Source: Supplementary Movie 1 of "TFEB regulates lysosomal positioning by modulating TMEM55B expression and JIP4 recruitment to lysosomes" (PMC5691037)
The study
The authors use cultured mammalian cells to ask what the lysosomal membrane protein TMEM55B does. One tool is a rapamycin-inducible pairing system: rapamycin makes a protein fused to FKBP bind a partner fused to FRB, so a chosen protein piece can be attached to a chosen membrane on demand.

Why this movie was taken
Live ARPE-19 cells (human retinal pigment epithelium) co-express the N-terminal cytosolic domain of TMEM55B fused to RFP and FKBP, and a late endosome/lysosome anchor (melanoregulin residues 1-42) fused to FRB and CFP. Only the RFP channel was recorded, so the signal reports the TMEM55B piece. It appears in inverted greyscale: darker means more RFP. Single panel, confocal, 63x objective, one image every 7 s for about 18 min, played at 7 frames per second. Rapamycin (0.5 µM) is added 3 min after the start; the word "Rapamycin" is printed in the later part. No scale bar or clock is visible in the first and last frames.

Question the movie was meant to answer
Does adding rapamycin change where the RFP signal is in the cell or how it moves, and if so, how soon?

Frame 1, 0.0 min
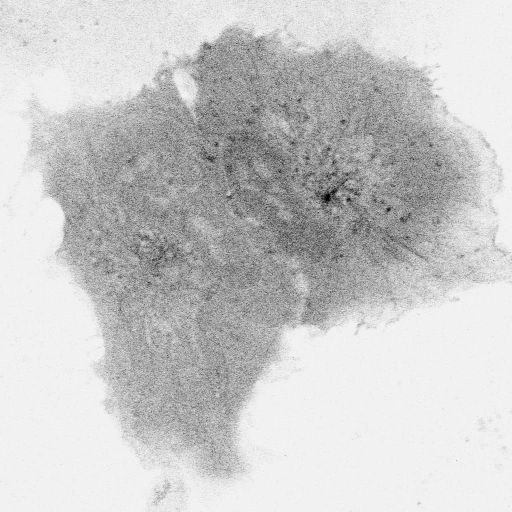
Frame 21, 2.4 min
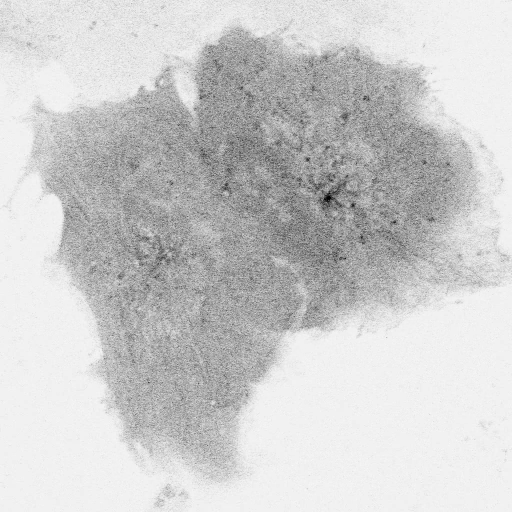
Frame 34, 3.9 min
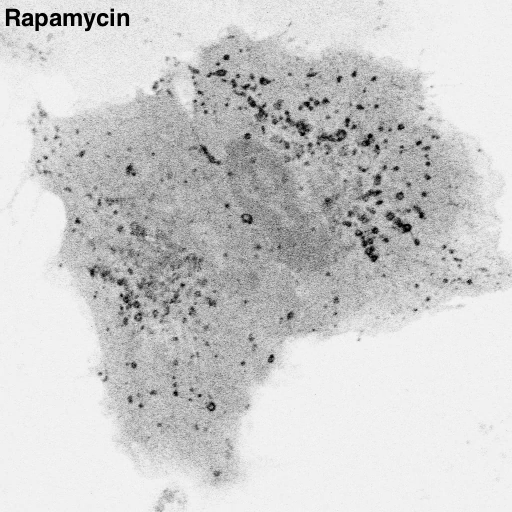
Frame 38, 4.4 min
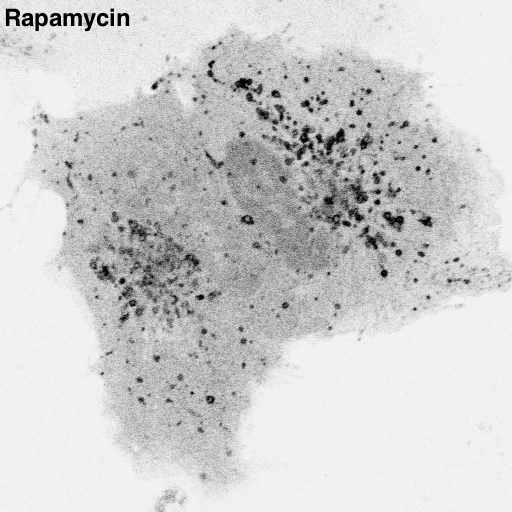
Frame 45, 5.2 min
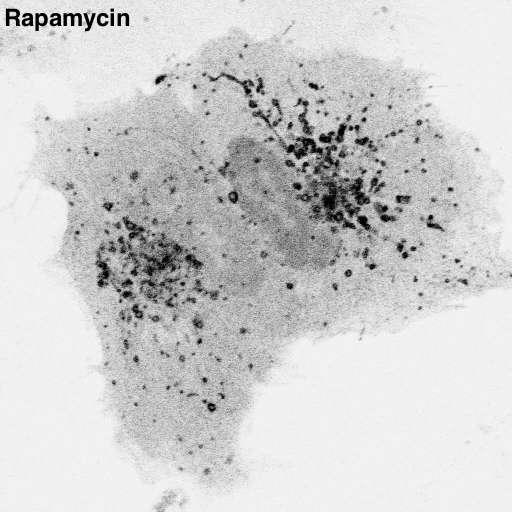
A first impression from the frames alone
The soluble TMEM55B piece marks an aster-like focus before the drug, and the focus fades as lysosomes load. Seen: from 0.0 to 2.5 min the focus looks like a hub with short radiating arms. It is weaker at 3.1–3.5 min and only a faint spot by 3.9–4.0 min, just as puncta elsewhere darken and before vesicles reach it. The lysosomes then build their dense core at almost the same place. The notes said the focus does not brighten; its loss during capture is additional. Inference: the free domain may bind reversibly to centrosome-linked machinery (for example an adaptor with dynein, or short microtubules or recycling tubules), and the lysosomes then compete for that pool. A rigid aggregate or RFP trapped in a lysosome lumen should not drain this fast. A focus change near drug addition is the main alternative.

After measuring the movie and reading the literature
Central spot fades mostly before lysosomes load
In one cell a star-shaped spot beside the nucleus is present before the drug, and about 70% of its fading comes before lysosomes collect the protein and alongside fading of unrelated image detail, which points to a focus shift; a smaller later loss from its arms cannot be told apart from further focus change.

The tests that would settle this cannot be run: there is no z-stack, no centrosome or membrane marker, no photobleaching, no RFP-FKBP-only cell and no second movie. What follows concerns one movie and two cells.

Seen: before rapamycin, one of two cells has a compact focus beside its nucleus with a prominent arm and weaker rays; the other has a faint network. The first reader read the fading of the focus as a centrosome-linked pool drained by lysosomes.

Most of the fade comes too early for that. Disk signal is at 0.68 of its start in frames 24-26, about 70% of the loss reached by frame 34, while puncta load is still at baseline; loading starts at frame 27. Unrelated detail goes at the same time. Before loading, the arms lose 0.27 of their contrast, the left network 0.24, the right nucleus 0.24 and the left nucleus 0.35. Whole-frame brightness dips while empty background holds. Simulated blur reproduces the right nucleus and the arms together, but predicts too much loss in core and left network. A focus shift around drug addition is therefore the best explanation of the main step, at about 70%, and it is inferred.

The later part is less clear, and here a check went against my first report. I had found no extra loss with loading, but that measure was weighted to the core, where 14-45% of pixels are clipped before the drug. With arms measured separately and right-nucleus texture as covariate, contrast falls with loading: arms -0.26 (-0.39 to -0.15), left network -0.60 (-0.70 to -0.51). The core does not (+0.21, biased by clipping). But the left nucleus, which should not drain, also gives -0.15 to -0.27, so the effect is not specific to the focus. Draining, general depletion and continued focus change remain possible.

The core never vanishes; from frame 35 it darkens again in place while bright puncta are still 12-20 pixels away.

The source paper calls the domain cytosolic, shows it diffuse in Fig. 3 before drug, and shows JIP4 pulled down with it even without rapamycin in Fig. 4a. That makes a JIP4-linked focus plausible, not shown. The Mreg anchor's own juxtanuclear patch is another candidate. Nothing I read reports the focus or its fade; Supplementary Figs 2-4 were unavailable. What is left as new is a small undescribed aster in one cell.

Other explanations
1. Lysosomes drain a reversible adaptor-bound pool (first reader). For: negative load terms in arms and left network, 2 of 2 cells; Fig. 4a shows JIP4 pulled down with the domain without rapamycin. Against: about 70% of the raw loss precedes loading; left nucleus gives a similar load term to the arms; core shows no fall relative to cytosol (but clipped); JIP4 pull-down looks similar with and without rapamycin at 2 h. As a contributor to the late part about 15%; as the cause of the main fade under 5%.
2. The focus falls in proportion to the free pool. For: during frames 26-34 raw disk excess falls 2.5 +/- 1.1% per frame, cytosol 2.3 +/- 0.4%; core/cytosol ratio stays 1.14-1.40. Against: focus or brightness changes would do the same; arms fall beyond local brightness. About 30% as a contributor.
3. Real dispersal of the aster by the medium addition (cooling, flow, contact). For: coincides with it, core and arms behave differently. Against: 2 of 2 nuclei fade equally. About 12%.
4. Photobleaching: brightness nearly flat in frames 1-16, so not the step. About 3%.
5. Clipping and drift: shown, they distort the reading, but drift-followed, largely unclipped measures still fall.

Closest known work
Nearest opened: PMC5691037 (source): same constructs, cytosolic before drug, recruitment and clustering after, domain binds JIP4. Left as new: only that a pre-drug aster is visible in 1 of 2 cells; draining is not established. PMC8938454 (opened, passages): same FRB/FKBP approach with the JIP4-dynein partner RUFY3 on mitochondria; the passages read mention no focus fading. PMC9670204 (opened, passages): JIP4-dependent lysosome clustering at the gamma-tubulin-marked centre; no free TMEM55B piece. PMC12393467 (opened, one passage): structure of the domain and RILPL1 binding. PMC9198432, PMC9346292 (not opened, abstracts): RILPL1 and phospho-Rab10 at centrosomes; a lead only.

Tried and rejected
My first claim that loading adds nothing: it rested on a whole-focus template weighted to clipped core pixels; separating the arms reversed the load term, so the claim is withdrawn. Fixed-pixel intensity (drift). Core ratio as sole evidence (clipping). Fibre, vacuole, debris and neighbour patches as focus references (noisy or altered by puncta or drift). Plain blur as a full account (does not fit core or left network). The frame 145 dip as a matched control: the focus is by then buried in lysosomes.

